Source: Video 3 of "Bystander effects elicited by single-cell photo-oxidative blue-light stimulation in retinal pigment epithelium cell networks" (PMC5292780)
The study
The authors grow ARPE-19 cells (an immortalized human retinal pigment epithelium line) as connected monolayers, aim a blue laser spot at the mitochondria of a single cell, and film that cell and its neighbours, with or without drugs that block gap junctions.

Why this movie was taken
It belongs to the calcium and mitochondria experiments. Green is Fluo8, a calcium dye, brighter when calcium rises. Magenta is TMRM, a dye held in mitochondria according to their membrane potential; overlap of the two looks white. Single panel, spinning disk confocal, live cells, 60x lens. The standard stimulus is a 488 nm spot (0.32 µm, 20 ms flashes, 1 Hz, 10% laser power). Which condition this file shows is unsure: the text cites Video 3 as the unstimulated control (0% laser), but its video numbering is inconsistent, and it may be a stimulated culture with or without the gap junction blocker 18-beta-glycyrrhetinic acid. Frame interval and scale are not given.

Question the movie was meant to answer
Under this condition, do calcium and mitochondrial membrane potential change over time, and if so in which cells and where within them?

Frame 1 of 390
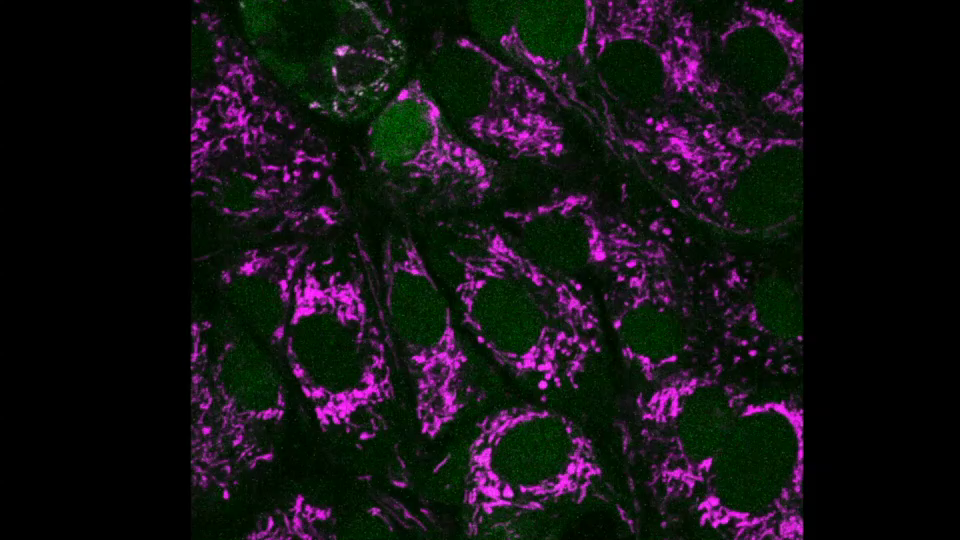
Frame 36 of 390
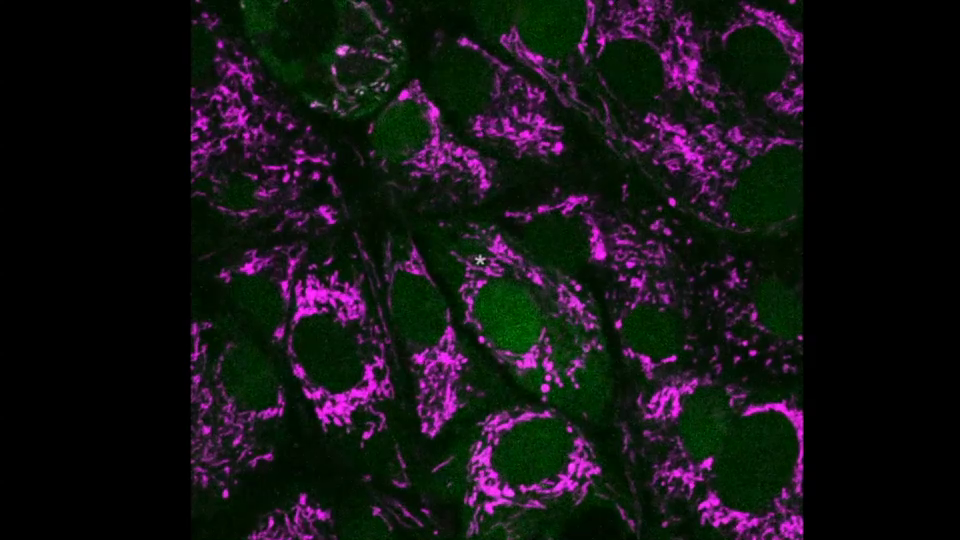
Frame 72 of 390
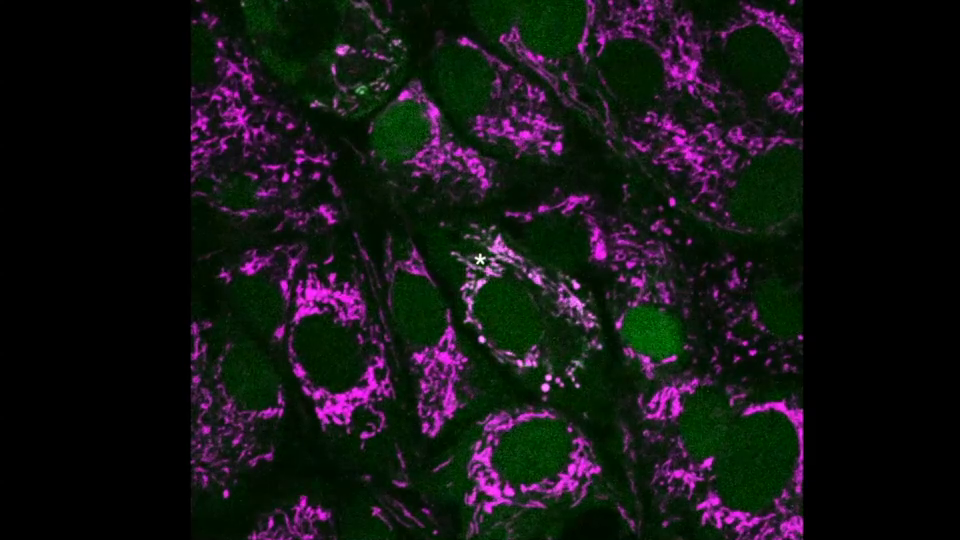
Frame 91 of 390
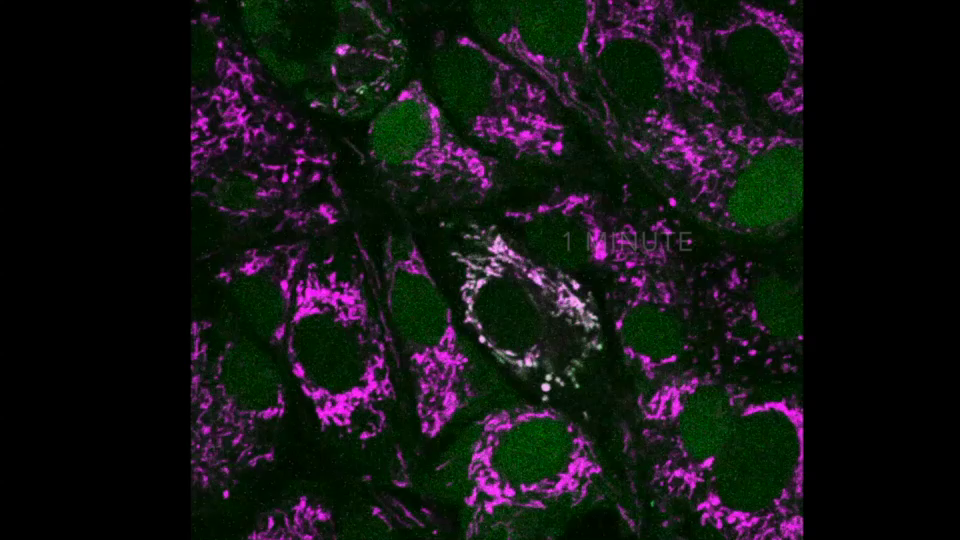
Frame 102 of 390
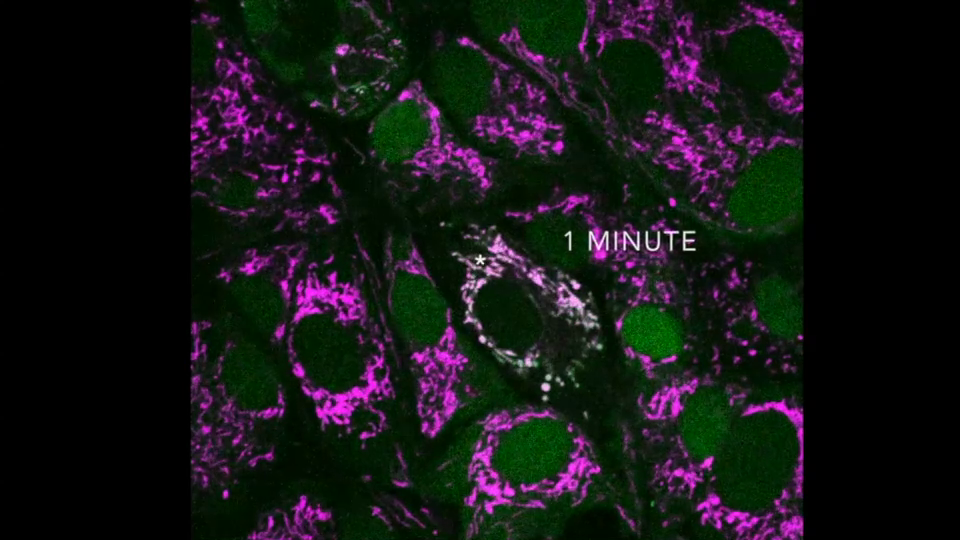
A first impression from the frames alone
First depolarization occurs across the nucleus from the mark, together with the calcium rise, and spares mitochondria beside the mark. Frames: TMRM falls in one patch beyond the nucleus, no later than the nuclear and cytosolic Fluo8 rise (about 30-36), and is almost gone there by about 45-56. Mitochondria beside the asterisk stay bright and later brighten further. Knowledge: phototoxic damage is expected to start at the spot. Inference: the marker may be misplaced, or a diffusible signal such as calcium or oxidant may reach a more vulnerable subpopulation. That patch already looked more fragmented at frame 1. If the mark is correct, this is depolarization at a distance, which simple local damage would not predict.

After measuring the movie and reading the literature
Movie's laser mark is misplaced; damage starts locally
In the one cell filmed, the mitochondria that fail first lie about 23 µm from the star drawn on the movie, but the paper's own figure of the same cell puts the star on that patch, so this is very probably ordinary damage at the laser spot with a misplaced label.

In the one stimulated cell of this movie, TMRM is lost first in a compact patch below and to the right of the nucleus, while mitochondria around the asterisk keep theirs. That observation is sound. The patch core drops from 155 to 56 between frames 24 and 25 and is nearly gone by frame 33. The hole widens around a fixed centre until about frame 50. Mitochondria around the movie's asterisk stay flat through frame 62, and neighbour tiles have a median ratio of 1.00.

The inference that damage begins away from the beam is not supported. The beam position was never recorded, so no test here is final. But Figure 4a shows the same cell as the vehicle-treated, photostimulated example, with its asterisk on the patch. Registering two panels places that asterisk at (566,356) and (557,357), 18 to 20 px from the loss peak; the movie's asterisk is about 114 px away, roughly 4 against 23 µm. Moreover, Video 3's asterisk occupies the same screen position as Video 2's, on the frame's midline, although the fields differ. A label carried over between video edits would explain this; that step is inferred.

Calcium agrees in this cell: the origin that best orders the Fluo8 rise is near (575,350), beside the figure's mark, and the rise reaches the movie's mark last. This test has a weakness. Applied to the Fluo8-only movies, rise time followed distance from the mark in Video 2 but not clearly in Video 1, where the earliest calcium was about 60 px from the asterisk. Asterisks may often be approximate, or calcium need not start exactly at the beam. In Video 4, the only other TMRM movie opened, the early loss is about 14 px from the asterisk.

The best explanation is a misplaced marker with local damage at the true spot (0.95). Whether the first step is bleaching, depolarization or both is untested; the later growth exceeds the nominal 0.32 µm spot.

The paper reports only whole-cell TMRM changes, though the hole is visible in its 1 min panel. Spot-confined loss of a potential dye is known from ion microbeams (PMC5404225), and loss in unirradiated mitochondria from partial photosensitization (PMC6009383). What remains is a correction: Video 3 is the vehicle stimulated culture, not the unstimulated control the text cites, and its asterisk should not be used to measure distance from the beam.

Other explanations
(a) Movie mark correct; a diffusible signal (calcium or oxidant) reaches a more vulnerable distant patch first. FOR: the movie's asterisk; and Video 1, where early calcium is about 60 px from the mark. AGAINST: Figure 4a, the asterisk position shared with Video 2, calcium late at the movie mark, TMRM loss before calcium and as a focal step, Video 4. Probability 0.03. 
(b) Direct photobleaching of TMRM by the spot rather than loss of potential. FOR: one-frame step, small core. AGAINST as a whole account: the hole grows over frames 26-56 far beyond a 0.32 µm spot. Compatible with misplacement; chance that bleaching contributes to the core about 0.5; untested. 
(c) Focus, drift, scaling or a splice. AGAINST: neighbour tiles and the rest of the cell stay near 1.0. Probability 0.01. 
(d) The patch was already unhealthy and fell by itself. FOR: looks fragmented at frame 1. AGAINST: stable for 24 frames, then a step just before calcium onset. Probability 0.01.

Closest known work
Source PMC5292780 (opened): same cell in Figure 4a with the mark on the failing patch; does not describe the focal hole. 
Nearest other paper, PMC5404225 (opened, passages): ion microbeam on TMRE-stained mitochondria gives near-instant loss confined to the targeted area; same local-hit behaviour, but carbon ions and protons rather than 488 nm light. 
PMC6009383 (opened, abstract only available): irradiating part of the mitochondria with CMXRos as sensitizer makes nonirradiated mitochondria lose potential; that is depolarization at a distance, with a different dye and cell. 
PMC3150422 (opened, passages) and PMC2813265 (search result only): ROS-induced ROS release between mitochondria; bears on later spread only. 
Left as new: nothing biological; only the correction of the movie's label and condition.

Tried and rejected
First tile analysis selected background instead of the cell (0 early tiles; weak calcium correlations); discarded and redone with a hand-drawn cell outline. Location of maximum Fluo8 rise was noisy at frames 26-30 (near (600,342)), so half-rise times were used. Pixels under the glyph were uninformative because it fades. Calcium origin as a general test of the asterisk: supported in Video 2, not in Video 1, so not relied on alone.

